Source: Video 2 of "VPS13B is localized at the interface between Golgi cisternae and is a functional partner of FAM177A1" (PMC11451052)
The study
The authors ask where in the Golgi complex VPS13B sits. It belongs to a protein family thought to carry lipids in bulk between closely apposed membranes. They use super-resolution imaging of fixed cells and live imaging of cells given a hypotonic shock.

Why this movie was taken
Hypotonic shock quickly expands the cytoplasm and reduces organelle crowding, so protein positions relative to membranes are easier to see than in untreated cells. One live COS7 cell expresses three tagged proteins: VPS13B^Halo (full-length human VPS13B, introduced by transfection), ZFPL1-GFP (cis-Golgi marker) and GalT-RFP (trans-Golgi marker). Single merged panel, with signals in blue, green and magenta; overlaps can look cyan or white. The text does not say which colour is which protein. The printed clock (min:sec) runs from 00:00 to 08:30, about 5 s per frame; the exact moment of the shock is not stated. Scale bar 1 µm.

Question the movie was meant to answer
During hypotonic shock, how do the shape and arrangement of the labelled Golgi membranes change, if at all, and where is VPS13B relative to the two markers?

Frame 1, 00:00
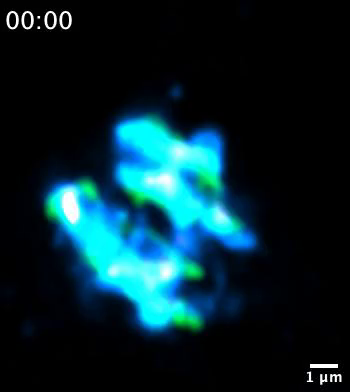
The Golgi complex of this COS7 cell is still compact, with ribbon-like stacks forming two thick arms linked by thinner bridges, together about 7-8 µm across. In mammalian cells generally, flattened cisternae are stacked and joined sideways into a ribbon. Cargo from the ER enters at the cis face, marked by ZFPL1, and leaves from the trans side, where GalT, a sugar-adding enzyme, resides. VPS13 proteins are thought to act as bridges along which lipids slide between closely apposed membranes, so VPS13B's address should hint at which membranes it could connect.

Neighbouring cisternae normally lie only tens of nanometres apart, below what this live imaging can resolve. Hypotonic shock drives water into the cell, dilutes the crowded cytoplasm and may swell or separate membranes enough to reveal who sits where.

At this point the ribbon shows no obvious vesiculation. Two of the three signals overlap along most of both arms, all three coincide at a few bright patches, and single signals emerge only at some tips and edges, consistent with cis and trans membranes packed together but slightly offset. VPS13B cannot yet be assigned to either face, and whether water entry has already begun is unknown.

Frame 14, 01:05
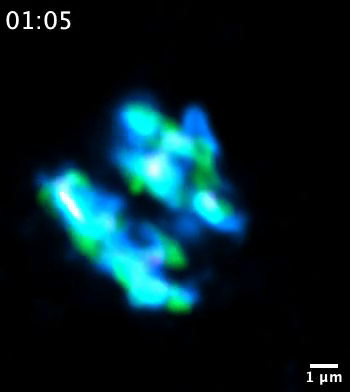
The Golgi complex resolves into more distinct subdomains while staying an assembled, two-armed ribbon, and it does so without spreading: its long span stays at 7.7-7.9 µm. In the upper arm, the continuous overlap of two proteins gives way to separate patches, and a gap appears between its main body and its outer tip. One of those proteins now stands alone along more edges, notably between the upper patches and along the inner and outer flanks of the lower arm. At the inner knob of that arm, the third protein falls to less than half its starting brightness while the upper arm's core barely changes, so membranes there have probably shifted apart or left focus rather than simply bleached.

Water entry that relaxes packing between cisternae could do this. However, all three signals fade gradually over this minute, and a very bright, blended overlap would separate into patches as it dims even if no membrane moved. Tilting or a small focus change could add to it, so I would not call the ribbon loosened or the bridges between the arms severed. No cisterna has clearly ballooned or vesiculated, and VPS13B still cannot be placed on the cis or trans side.

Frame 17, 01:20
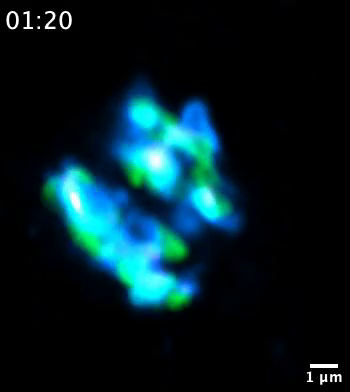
The two-armed ribbon stays assembled, and membranes on the inner side of its lower arm now close around a small gap. One protein traces a nearly complete ring, about 1 µm across, around a dim centre that was an open-sided bay 15 s earlier. A second protein sits beside this ring as a separate lobe rather than around it, so the two occupy neighbouring but distinct membranes there.

Swelling would be expected to widen the space inside the ring, yet here the gap narrows to about 0.5 µm and its centre brightens as the ring closes. A curling cisterna, tubules drawing together or membranes moving through focus therefore fit better than an inflating lumen, and I see no clear sign of swelling yet.

At the outer end of the same arm, the brightest part of the strip where all three proteins coincide shortens, consistent with further unpacking, though fading of the signals could contribute. The overlap at the inner knob recovers briefly and then drops back to its 01:05 level. VPS13B's side remains unresolved.

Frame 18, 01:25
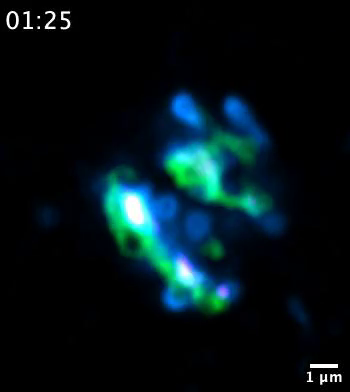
The Golgi complex changes abruptly here. Within 5 s the whole organelle shifts by about 1.5 µm, its two broadly overlapping membrane signals dim by roughly 40%, and their overlap gives way to distinct membranes, though both arms are still recognisable. The protein that formed the earlier inner lobe now lines a thinner band with a roughly 1 µm ring around a dark centre on the lower arm's outer flank. The protein that traced the previous ring now stands alone in rounded bodies between the arms and in two lobes at the upper arm's tips. The third protein is concentrated in a few compact patches, including a spot at the lower tip that it shares with only one partner.

This may be the shock taking hold, with water swelling cisternae and prying stacks apart. However, the shared jump and the simultaneous dimming suggest a cell, stage or focus shift, which would reveal a different plane and make membranes that were already separate look newly parted. The earlier ring cannot be tracked through it, and the outer three-protein patch is now larger, so its shortening was not lasting unpacking. VPS13B's side remains unresolved.

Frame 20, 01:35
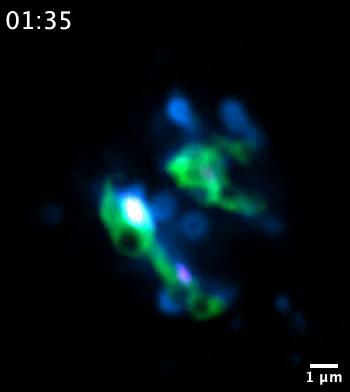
Swelling of Golgi membranes now looks more likely, because the dark centre of the ring on the lower arm's outer flank widens steadily over 10 s, from roughly 0.5 to 0.7 µm, while the protein lining it stays continuous. The same protein now surrounds a second, smaller dark centre at that arm's lower tip. Water entering the lumen would probably stretch cisternae this way, although fluid trapped between curved membranes could look alike.

All three signals dim together over the same 10 s, the third most, so other losses of overlap are less informative. The upper arm keeps mostly the ring-lining protein, in a net-like pattern. Midway along the lower arm, the three-protein patch shrinks to a compact focus of the third protein with little ring-lining protein, while the large inner patch persists. The whole complex is probably leaving its best focus, so I would not take these changes as proteins moving apart.

The lower-tip spot of the third protein and a small body between the arms fade out for the same likely reason, and I would not build on that spot's pairing. VPS13B still cannot be assigned.

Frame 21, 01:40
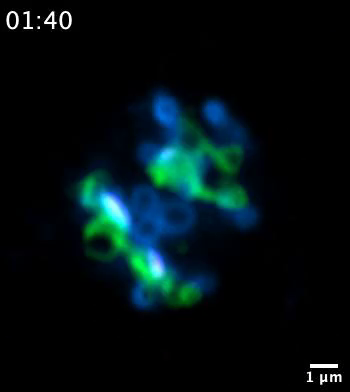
The Golgi membranes now look vesiculated in two separate populations. Between the arms, where two rounded bodies lay 5 s ago, one protein outlines three adjoining rings, each about 1 µm across with a dim centre. The other ring-lining protein still encloses the dark space on the lower arm's outer flank, which bulges out behind a thinner, dimmer wall. Rings without the other protein suggest that water is swelling distinct compartments, probably cis and trans. The complex also shifted by about 0.7 µm, so a new focal plane may have exposed some rings.

The third protein is not detectable around these rings. It remains in two elongated patches along the lower arm, between the two sets of membranes, where both other proteins overlap. If it is VPS13B, that would suit a bridge holding cis and trans membranes together, but this is a guess.

The mid-arm patch and upper arm regain some overlap, so their earlier separation was not lasting, and the lower tip's dark centre is no longer clear.

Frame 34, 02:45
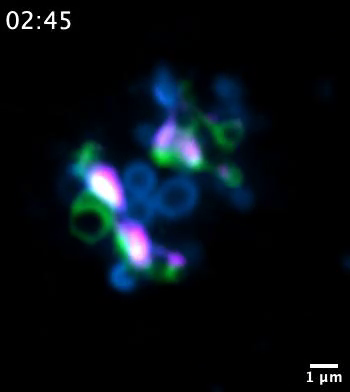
Both sets of Golgi membranes continue to swell moderately while the two arms stay assembled. The dark lumen of the outer-flank ring widens from about 0.75 to 0.9 µm. The largest ring between the arms holds a lumen of about 0.55 µm until 02:10, then opens to about 0.7 µm. At the upper arm's outer end, the outer-ring protein also comes to enclose a small lumen still joined to the arm by a strand. Growth without another large jump favours water inflating cisternae; GalT-marked Golgi membranes in COS-7 cells also enlarge in water (PMC6733880).

The third protein brightens about sevenfold between 02:05 and 02:10 at nearly every site, then fades slowly, while the other two membranes barely change shape. Recruitment would hardly reach every site within one 5 s step, so this is probably an imaging adjustment. It also reveals the third protein in the upper arm's core and at its tips, so its earlier apparent confinement to the lower arm was probably a detection limit.

Even now it does not visibly line either set of large swollen rings. It concentrates in two lower-arm patches between them, where all three proteins overlap, and in a thin strand to the lower tip. If this is VPS13B, it probably marks tight cis–trans contacts that resist swelling.

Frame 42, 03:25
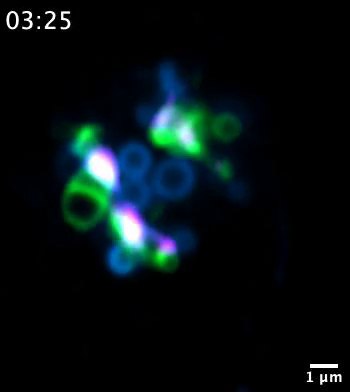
The swollen compartment on the outer flank keeps enlarging, while the largest ring between the arms rounds up more than it grows. The outer-flank ring's mean diameter, measured along its wall, rises from about 1.25 to 1.33 µm, and a dimmer strip begins to show beside its lumen. The largest inner ring changes from oval (1.27 by 1.00 µm) to more nearly circular (1.20 by 1.05 µm), as a membrane under tension would. Water entry is therefore probably still stretching at least some cisternae.

At the upper arm's outer end, the small hollow compartment changes between 02:50 and 03:00 from a triangle joined to the arm into a round ring that looks separate. That is probably a swelling cisterna, but its connection may simply have left focus, because a neighbouring lobe disappears and the outer-ring protein brightens about 1.6-fold nearly everywhere at 03:00. I would not read that brightening as recruitment.

The two lower-arm patches where all three proteins meet persist between the swollen populations. Within them, the outer-ring protein extends toward its own ring and the third protein slightly toward the inner rings, so the overlap is layered. If the third protein is VPS13B, this supports an interface position, but neither marker's identity nor physical tethering is shown.

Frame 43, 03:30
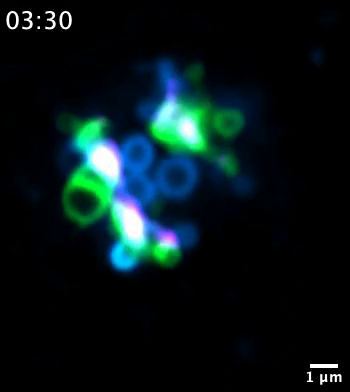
The swollen Golgi compartments hold their form over these 5 s. The largest inner ring and the outer-flank ring change diameter by only about 1-2%, too little to call growth over one step. The complex drifts together by only about 0.2 µm.

Both ring-lining proteins brighten about 1.4-fold at once, in the inner and outer-flank rings, in the rounded body at the foot of the lower arm and in faint peripheral spots, without any ring clearly changing size. New protein could hardly reach so many separate membranes so quickly, so this is probably an imaging adjustment, like the earlier jumps at 02:10 and 03:00.

The brighter signals make the layering easier to follow. The inner-ring protein runs along the inner face of both lower-arm patches and across the gap between them, with the outer-ring protein on the opposite side. Beside the large outer-flank lumen, a small second dark space is now visible behind a partition of outer-ring protein. This supports layered cis and trans membranes meeting at the patches. The third protein remains concentrated at those patches, at the lower tip and in the upper arm's core, which does not weaken.

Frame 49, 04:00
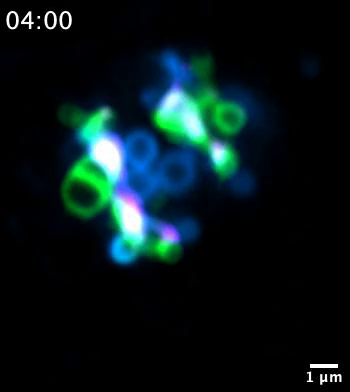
The swollen Golgi holds its layered layout, while the upper arm probably tilts or drifts through the focal plane. At that arm's lower end, a faint patch brightens over 30 s into a compact site where all three proteins meet, with a lobe of outer-ring protein beyond it. Its neighbouring three-protein focus in the arm's core becomes slightly less prominent, and the nearby small outer ring sharpens. Membranes entering focus would explain these linked changes, though slow local assembly or movement along the arm is possible.

The largest inner ring's wall dims and blurs, and its visible lumen narrows from about 0.7 to 0.6 µm, whereas the large outer-flank lumen keeps its size. The small second lumen beside it opens further, to about 0.5 µm long. That argues against general deflation; the inner ring has probably left its widest plane while the outer flank may still be taking up water.

At the lower tip, the third protein still sits between a lobe of outer-ring protein and a body of inner-ring protein. This repeats the interface arrangement away from the two large patches, so if the third protein is VPS13B, it favours a cis–trans contact location. It does not prove tethering or lipid transfer.

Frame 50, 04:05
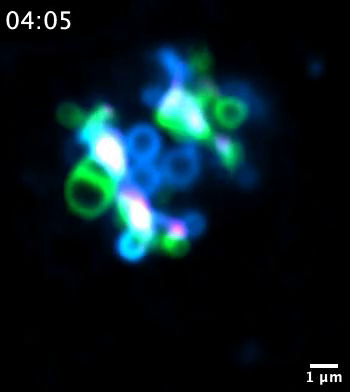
The swollen Golgi keeps its layered arrangement over these 5 s, with no sign of renewed swelling or collapse. The outer-flank ring and the largest inner ring hold their sizes while the complex drifts and turns slightly, by about 0.2-0.3 µm.

The inner-ring protein brightens together in its rings, at the foot of the lower arm and in faint spots far from the Golgi. As at 03:30, this is probably an imaging or focus change rather than recruitment. It makes the middle inner ring's dim centre clearer, supporting a set of adjoining swollen compartments.

At the upper arm's lower end, the recently brightened three-protein site dims and stretches within one frame. That favours membranes passing through focus over the slow assembly I allowed at 04:00.

The third protein persists in both lower-arm patches and at the lower tip, still between the two other proteins' membranes. If it is VPS13B, an interface position remains the best fit, though its identity is still inferred.

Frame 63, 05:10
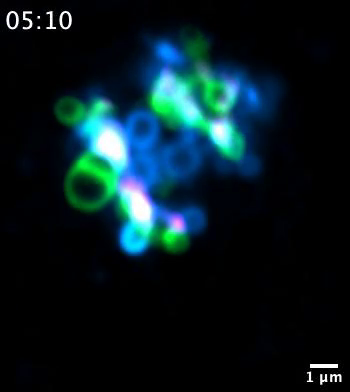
The outer-flank compartment goes on swelling slowly, while the upper arm rearranges or tilts. Over 65 s the large outer-flank ring widens by about 6%, to a mean of 1.45 µm, and the second lumen behind its partition also enlarges. The largest inner ring keeps its size but looks blurred. Water is therefore probably still entering or redistributing on the outer flank, though a slow focus drift toward its widest plane could look similar. At the lower arm's outer end, a dim round lobe of outer-ring protein gradually sharpens into a ring about 1 µm across, either a cisterna still swelling or one entering focus.

In the upper arm, the three-protein site at the lower end regains brightness between about 04:15 and 04:50 and then persists, so its dimming at 04:05 was not a lasting loss. From about 04:25, the third and inner-ring proteins also appear along one side of the small outer ring, rather than evenly around it. The upper arm shifts relative to the lower one, so changing focus probably contributes, though slow local reassembly is possible.

That one-sided patch repeats the interface pattern: if the third protein is VPS13B, it favours places where the two marker membranes meet. The separation is incomplete, since the rounded compartment at the lower arm's foot shows both marker-like signals.

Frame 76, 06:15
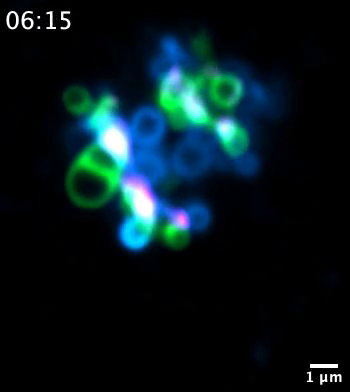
The outer-flank membranes keep filling slowly, while the contacts where all three proteins meet stay compact. The large outer-flank lumen has almost stopped widening, but the smaller lumen beside it grows by about half in area, leaving a clearer partition of outer-ring protein between them. They are probably two adjoining swollen cisternae, or one cisterna with a fold. At the upper arm's lower end, the elongated lobe of outer-ring protein becomes a rounded body with a dim centre, capped on one side by the three-protein site. Late filling or a slight focus change could produce both. Slow filling is plausible: cells placed in water reach their largest volume only after about 4-12 min (PMC6733880).

The third protein stays in the two lower-arm patches and at the lower tip, between the same partners. If it is VPS13B, it marks membrane appositions that water has not visibly pried apart. The one-sided patch on the small outer ring dims to about half its brightness by 05:30 and then fluctuates without vanishing, so it is weaker evidence than the steadier sites.

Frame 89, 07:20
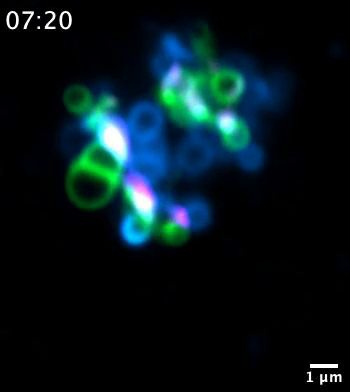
The swollen Golgi shows no recovery, and one outer-flank compartment is still opening. The large outer-flank lumen keeps its size, but the smaller one behind the partition widens by about a third in area and darkens. Water may still be moving into it, or its widest plane may be coming into focus.

Between the arms, the middle inner-ring compartment loses its dim centre by 06:50 and blends with the ring above it into a continuous column. Membranes overlapping or leaving focus probably explain this; fusion is possible, but no shared lumen appears. At the lower arm's foot, the compartment carrying both marker-like signals shows a clearer lumen without obvious growth. The third protein does not visibly line it, so the mere presence of both signals does not predict where that protein concentrates.

The third protein remains in both lower-arm patches and at the lower tip, between the same partners. It also persists, dimly, on one side of the small outer ring throughout this minute. If it is VPS13B, a stable interface position still fits best.

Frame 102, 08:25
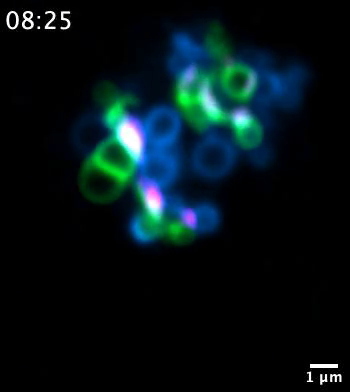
The swollen Golgi keeps its layered layout to nearly the end of the movie, with the stacks still neither recovering nor coming apart. The middle inner-ring compartment regains a separate dim centre by about 07:50, which argues against the fusion I allowed at 07:20. The largest inner ring, blurred for several minutes, sharpens again around a clear lumen, measuring about 1.2 µm along its wall. A faint ring of the same protein, about 1 µm across, also comes into view on the outer side of the lower arm, beside the partitioned lumens. Meanwhile the small ring at the lower arm's outer end fades to a blur, and the larger outer-flank lumen narrows while the smaller one becomes rounder. These opposite changes, accompanied by a shift of the whole complex by about 0.5 µm, fit a new focal level better than further swelling. The new outer ring also means that the inner-ring protein is not confined to the space between the arms.

At the lower arm's foot, the inner- and outer-ring proteins now lie mostly on opposite sides, so the compartment I described as carrying both may be two closely apposed ones.

The third protein persists in both lower-arm patches and at the lower tip, and on one side of the small outer ring it dims around 08:00 and returns, without encircling any swollen lumen. If it is VPS13B, it most likely sits at cis–trans interfaces that withstand shock; lipid transfer itself is not shown.

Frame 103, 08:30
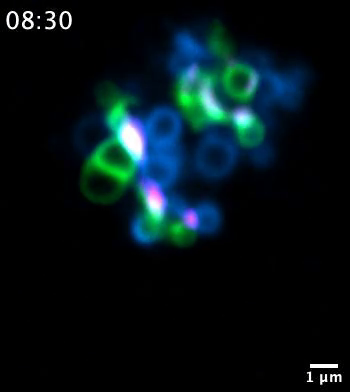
The Golgi ends the movie swollen but still assembled. Over these last 5 s the complex hardly moves, and the partitioned outer-flank lumens and the rings between the arms keep their form. Five seconds cannot show whether water entry has reached balance, but no recovery is visible by 08:30. In other hypotonic experiments, swollen cells and organelles shrank again once culture medium was restored (PMC6733880), so none need be expected here if the dilute medium stays.

The third protein stays in both lower-arm patches, at the lower tip and on one side of the small outer ring. ZFPL1 and GalT are both integral membrane proteins, so either could spread around a swollen compartment, as the two ring-lining proteins do. A protein that never encircles a lumen and gathers where those membranes meet is probably VPS13B, whose family consists of peripheral membrane proteins (PMC11247020).

On that reading, the shock separates much of the cis and trans membrane into distinct swollen compartments, with VPS13B kept at their interface whichever marker is which. The patches are too small to show whether it spans both membranes or sits on one, and neither tethering nor lipid transfer is shown.

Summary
The Golgi sorts and modifies cargo across stacked cisternae, from the cis face (ZFPL1) to the trans side (GalT). VPS13B could carry lipids between closely apposed membranes. At 00:00 the ribbon is compact and the signals largely overlap. It looks more subdivided by 01:05, but its span does not grow and its signals fade, so true loosening is uncertain. Between 01:25 and 01:40, distinct rings with dark centres appear amid abrupt shifts and dimming of the whole complex, so a focus change contributes. The lumens then widen moderately, which fits water inflating cisternae: the outer-flank lumen goes from about 0.5 µm (01:25) to 0.9 µm (02:45), and the largest lumen between the arms from about 0.55 to 0.7 µm. One membrane protein outlines compartments between the arms, and another outlines those on the lower arm's outer flank. The largest inner ring stops growing by about 03:25. The outer-flank ring widens slowly until about 06:15, by roughly 10% after 03:25, and a second lumen visible from about 03:30 enlarges until at least 07:20. Compact sites where all three proteins meet persist between the two populations. At 08:30 the Golgi is still swollen, assembled and unrecovered. Simultaneous brightness jumps at 02:10, 03:00, 03:30 and 04:05 were probably imaging changes.

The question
The movie answers this partly. Ribbon membranes that overlap at 00:00 are seen as separate, rounded compartments carrying mostly different markers (01:40, 03:30), and these remain to 08:30. The abrupt first separation coincides with a shift, but the slower lumen widening afterwards supports real swelling. VPS13B's position is an inference, because no signal is assigned to a protein. Two signals line swollen rings, as the integral membrane proteins ZFPL1 and GalT could. The third never encircles a lumen and sits mainly where the other two meet, best seen at the lower tip and lower-arm patches at 03:30, 05:10 and 08:30. If it is VPS13B, it lies at the cis–trans interface. Which ring population is cis, and whether VPS13B bridges both membranes, remain unresolved. The populations are not strictly on opposite sides, because a faint ring of the inner-ring protein also appears on the outer side of the lower arm by about 07:45.

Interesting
1. The proposed VPS13B signal is uneven. It is strong in a few patches but not evident at the lower arm's foot, where both marker membranes also meet (08:30). Contacts may differ in composition, or expression may limit detection. Moderate confidence. Test with endogenously tagged VPS13B and correlative electron microscopy.

2. The three-protein patches stay compact while neighbouring membranes swell (03:30–08:30). They may be stack cores held by adhesion, with swelling at the rims. Moderate confidence about persistence, low about mechanism. Repeat the shock after removing VPS13B or GRASP stacking proteins. If patches persist without VPS13B, it marks the contact rather than maintaining it.

3. Two outer-flank lumens share a partition (03:30–08:30), and the smaller one keeps widening after the larger has nearly stopped. They could be adhering cisternae, a hemifused pair or one folded cisterna. The partition is clear, its nature uncertain. Electron tomography would count its bilayers, and bleaching one lumen's membrane would show whether marker protein flows in from the other.

